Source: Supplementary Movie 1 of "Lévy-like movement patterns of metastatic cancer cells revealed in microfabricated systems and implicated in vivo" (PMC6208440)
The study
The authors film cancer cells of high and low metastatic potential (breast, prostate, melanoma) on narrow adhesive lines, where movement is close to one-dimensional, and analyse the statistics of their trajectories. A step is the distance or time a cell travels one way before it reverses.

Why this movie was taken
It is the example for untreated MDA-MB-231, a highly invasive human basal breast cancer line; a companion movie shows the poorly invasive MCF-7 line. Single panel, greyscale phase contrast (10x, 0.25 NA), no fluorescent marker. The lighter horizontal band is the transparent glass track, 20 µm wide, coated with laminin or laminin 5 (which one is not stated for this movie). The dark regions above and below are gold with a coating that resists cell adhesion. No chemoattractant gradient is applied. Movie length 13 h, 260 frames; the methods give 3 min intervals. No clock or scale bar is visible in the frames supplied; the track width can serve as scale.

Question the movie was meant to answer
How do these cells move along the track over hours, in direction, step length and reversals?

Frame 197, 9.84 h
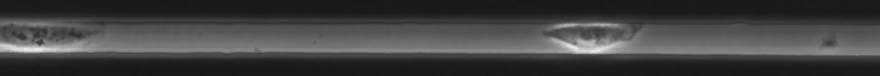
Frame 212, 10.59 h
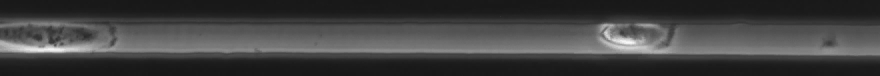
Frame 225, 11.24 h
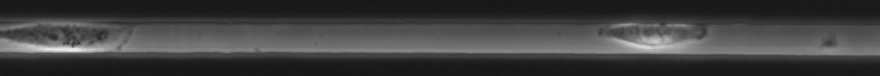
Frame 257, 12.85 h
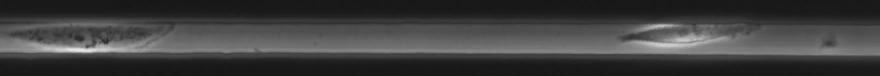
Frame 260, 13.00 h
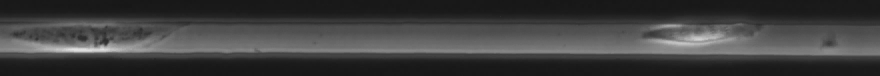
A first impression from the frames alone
Near-reversal in which the body backs up although the old front never retreats. Seen: the rear widens from a knob to a rim across most of the track (about 11.8-12.25 h), the original front thins to a taper on one edge, the cell reaches about 94 µm, and by my earlier measurement the granular body shifts about 6 µm backward before recovering. Established: reversal needs the opposite end to take over. Inference: body direction and front direction can separate, so the cell may cross part of a reversal threshold and return. Whether this counts as a step depends on the tracked feature, which matters for step-length statistics.

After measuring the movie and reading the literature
Cancer cell backs up, then resumes forward movement
In one filmed breast cancer cell, after almost 12 hours of travel one way, the body slid back about 6 µm while the rear spread into what looked like a second front, and then it moved on again although the tip of its original front had withdrawn only briefly.

What cannot be tested comes first. No nucleus, Rac, RhoA or force is labelled, so a partial polarity switch and a reversal threshold are ideas, not results. The count is one event in one untreated MDA-MB-231 cell.

The event itself is real. Texture tracking over 260 frames finds one backward excursion of the body above 1.5 µm: 5.8 µm, from frame 235, turning at 246 and made up by 253. Five regions followed separately return by about 5-7 µm, though with moderate correlations, and the kymographs show the same kink. Debris moves 0.2 µm and edge sharpness is steady, so drift and a global refocus are unlikely.

As this happens the pointed tail becomes a broad rim that moves about 15 µm backward, and the cell stretches to as much as 101 µm. The original front narrows to a taper. 'Never retreats' is wrong in detail: its lower part withdraws about 7 µm and its tip dips for two or three frames before moving on. Then the rim collapses to a tail and the body goes forward until the movie ends. The mask finds three other rear re-extensions; none moved the body back above 1 µm.

I read this as a transient two-fronted shape and an unsuccessful reversal. One PC-3M cell does something similar, back about 11 µm; three other movies show no clear case. The front slowed just as it met a small bump in the track edge, a possible trigger.

The wider claim, that such events matter for step statistics, weakened when tested. Turns do depend on feature and cut-off. But in my track the raw centre of mass is already cut into 71 runs, none above 87 min, while the body's longest run is 570 min; the event itself becomes 13 short fragments. Centroid jitter matters more. The paper's plots fit with this: longest MDA-MB-231 steps are about 150 min at 3 min and about 350 min at 6 min sampling, and the authors acknowledge centroid error.

The kind of behaviour is known. Supplementary Fig. 14 shows opposite-side protrusions in a control cell that keeps its direction, and a review of lane migration describes oscillating backs with steady fronts, and rear protrusions that favour reversal. What remains is a clean single example.

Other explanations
1. Tail re-extension with elastic recoil, no polarity change: about 15%. For: mask sees 3 other re-extensions in this movie. Against: none of those three moved the body back above 1 µm, and here the rear becomes a broad rim.
2. Granule redistribution or local phase-contrast change without body movement: about 8%. For: no nuclear label, modest correlations, bright patch inside the cell changes. Against: five regions agree, kymographs agree, outline shifts too, no global focus change.
3. Drift or duplicate frames: under 1%.
4. Track-edge bump as trigger (compatible with the main reading): about 30%. For: the front reaches the small bump near 485 µm just as it slows. Against: the tip later passes it, and the PC-3M event has no obvious bump. Not testable with one pass.

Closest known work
Nearest opened: PMC11062138 (passages read). Review of 1D lanes including MDA-MB-231, with front, nucleus and back tracked separately. Same: protrusions at both ends, back oscillating while the front advances almost steadily, spread states, transitions; long-lasting rearward protrusions raise the chance of reversal (it cites Amiri et al. 2023, not opened). Differs: passages read do not single out a body return with the front kept and direction resumed.
PMC7153896 (passages read): MDA-MB-231 on 20 µm lanes, nucleus tracked; completed repolarization at lane ends. Differs: boundary-induced and completed.
PMC8963884, PMC12392504, PMC9982589: search results only, not opened.
Left as new: one measured example, in an already described class of behaviour.

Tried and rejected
First whole-movie mask locked on the edge and trailing cell, discarded; guided mask and multi-window tracking replaced it. Its front trace plateaus wrongly near frames 90-115, so some centroid jitter is mine, and front claims rest on band measurement and eye. Mask rear trace probably misses thin tails, so '4 re-extensions' is a minimum. PC-3M end detector erratic, ends read by eye. Movie 11 crop cut off the upper cell. The claim that this event distorts Lévy steps was tested on this cell and dropped as a main claim.

